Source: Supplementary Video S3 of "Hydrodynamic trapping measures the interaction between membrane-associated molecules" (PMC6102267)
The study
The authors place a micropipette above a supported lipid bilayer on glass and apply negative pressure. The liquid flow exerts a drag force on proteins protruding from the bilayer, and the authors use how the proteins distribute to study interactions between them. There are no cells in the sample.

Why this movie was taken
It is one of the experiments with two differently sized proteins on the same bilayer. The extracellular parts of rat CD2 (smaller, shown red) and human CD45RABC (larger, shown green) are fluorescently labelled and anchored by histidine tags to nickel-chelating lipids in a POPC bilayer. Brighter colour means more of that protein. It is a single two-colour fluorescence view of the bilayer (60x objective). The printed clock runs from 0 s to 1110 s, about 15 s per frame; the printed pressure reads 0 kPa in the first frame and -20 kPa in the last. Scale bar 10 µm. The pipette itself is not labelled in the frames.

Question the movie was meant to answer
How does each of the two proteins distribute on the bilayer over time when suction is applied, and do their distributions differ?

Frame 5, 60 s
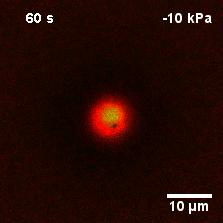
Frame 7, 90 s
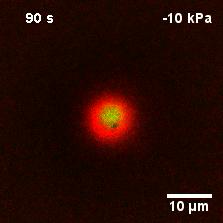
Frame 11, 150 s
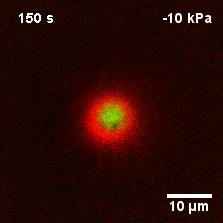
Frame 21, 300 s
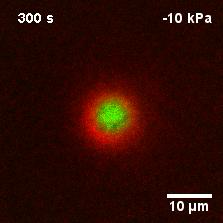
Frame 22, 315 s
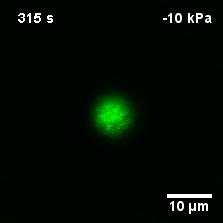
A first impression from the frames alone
CD2 overshoots at each pressure: fast gain, then slow loss while CD45RABC keeps arriving. Seen: CD2 gains quickly after suction starts, peaks by about 180 s, then its ring dims and spreads to 495 s at unchanged -10 kPa. The cycle repeats at -15 kPa (rise by frame 35, levelling near frame 41, lower by frames 52-53) and at -20 kPa (crest near frame 56, then slow decline). CD45RABC rises throughout. Known: a single species dragged against diffusion should approach its steady state without such an overshoot. Inference: the faster-filling smaller protein takes the trap first and is then evicted as the slower, more strongly dragged CD45RABC fills it, a two-dimensional analogue of competitive displacement (a Vroman-like sequence) driven by drag and excluded volume instead of binding affinity. Notes report that the CD2 total within about 17 µm hardly changes from 210 to 435 s, which favours redistribution over bleaching.

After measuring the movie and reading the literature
Large protein gradually pushes small one outward
In one recording, after each of three increases in suction the small protein first crowded in under the pipette and then moved slowly outward into a wider, dimmer ring as the larger protein kept arriving; most of it was moved and not lost.

The decisive tests are missing: no movie follows CD2 alone over time, and none varies CD45 density. What follows rests on one two-protein recording with three pressure steps.

Seen. After suction starts, the smaller protein CD2 collects quickly, then its ring dims and widens while CD45 keeps arriving. At -10 kPa the ring peak falls from 215 grey levels at 75 s to 113 at 495 s and its radius grows from 2.75 to 5.75 µm. It recovers to 169 and falls to 141 at -15 kPa, and recovers to 182 and falls to 163 at -20 kPa. This is 3 of 3 steps, and 8 of 8 sectors of the ring at each. The inner 6 µm loses CD2 at every step, but the amount within 17 µm does not fall: 24.7k to 24.5k, 27.4k to 30.2k, 34.1k to 36.6k. So 'loss' is mainly outward movement. The baseline limits this to about 10%, and the amount within 10 µm does fall late.

Checks. The inner decline continues at the same rate through an interval without red frames (-2.33 against -2.26 per 1000 s), though the ring peak fell slightly more slowly there (-1.91 against -2.32), so some bleaching is possible. CD45 keeps rising, which argues against a weakening trap or defocus. Streptavidin alone makes no ring and reaches a plateau at -10 kPa, but its centre at -3 kPa does drop about 7%. The paper's CD2-alone profile is a central peak with no ring (Fig. 3B), shown at one time only.

Inferred. Displacement of CD2 by CD45, through occupied area plus shielding from flow, fits best. A time-dependent model with the paper's interaction values and assumed diffusion and trap shape gives a falling, widening, renewed ring with a mostly steady total; CD2 alone gives none, and neither cause alone gives the whole pattern. It fails in places: no first-step ring in a weak trap, and a centre that becomes too empty in a strong one. 'Vroman-like' is only an analogy.

Already known. The source paper states the exclusion and both causes and plots the rise and fall of the ring for the first step (Fig. 4C); CD4 behaves similarly (Fig. S9). Its calculation keeps ring height constant (Fig. S7), and the authors call the underlying assumption crude. What remains is the repeat at later pressures and the near-constant total. Ten searches found nothing closer.

Verdict: real, expected for this system, essentially in the source paper.

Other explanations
1. Photobleaching of CD2 as main cause (about 5%). Test: decline across intervals with no red frames. First gap, inner 6 µm: -2.26 per ks before, -2.33 across, -2.9 after. Second gap: -0.53 and -1.5 before, -1.69 across. Ring peak, first gap: -2.32 before, -1.91 across, -2.53 after, slightly slower without red frames, which goes a little towards bleaching. Laser off in the gap is inferred from the blank channel. The peak recovers at each step, and the outer zone gains.

2. Weakening trap or pipette drift (about 4%). Against: CD45 keeps accumulating. The ring is brighter on the left, so flow is not perfectly symmetric, but all 8 sectors fall. Pipette height is not recorded in the frames; untested.

3. Defocus (about 2%). Against: the CD45 core brightens.

4. Dye quenching or energy transfer by CD45 (about 3%). Could dim red in the overlapping core; does not explain gain outside. Untested.

5. Shielding alone or area alone (about 4% together). Neither gave both the ring and its large fall; depends on assumed parameters.

6. Slow CD2 detachment (about 2% as main cause). A leak below roughly 10% of the total cannot be excluded.

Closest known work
NEAREST, OPENED: PMC6102267 (source): same kind of recording, same ring, same two causes. Left as new: repeat at two later steps, redistribution with a near-constant total, and a time-dependent model; all from one movie.
- PMC6170634 (opened, keyword passages): same group's review; larger molecules feel more drag, crowding excludes proteins from contacts. No two-protein kinetics in those passages.
- PMC11066866 (not opened, abstract): electrophoresis separates a transporter complex from a lipid probe in a supported membrane; different force, no overshoot reported in the abstract.
- PMC13088744 (not opened, abstract): simulated competitive replacement of proteins on liposomes by affinity.
Ten searches of open titles and abstracts found no other two-protein overshoot in a membrane trap; that is a limited search.

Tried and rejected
- True loss from the trap: rejected to about 10% by totals.
- Bleaching as main cause: gap test; not fully excluded.
- One-sided flow as cause: 8 of 8 sectors fall at each step.
- Codec or channel switch: 5-7% shift, avoided by same-state comparison.
- First S1 measurement had a wrong centre; redone.
- Model: first run failed (20), second gave negative concentrations (25), third used arbitrary interaction values (29), replaced by the paper's values (37, output cut off in the last case).
- My earlier statement that S7 contradicts the movie was too strong: authors state the approximation. My earlier statement that excluded area outranks shielding is withdrawn.

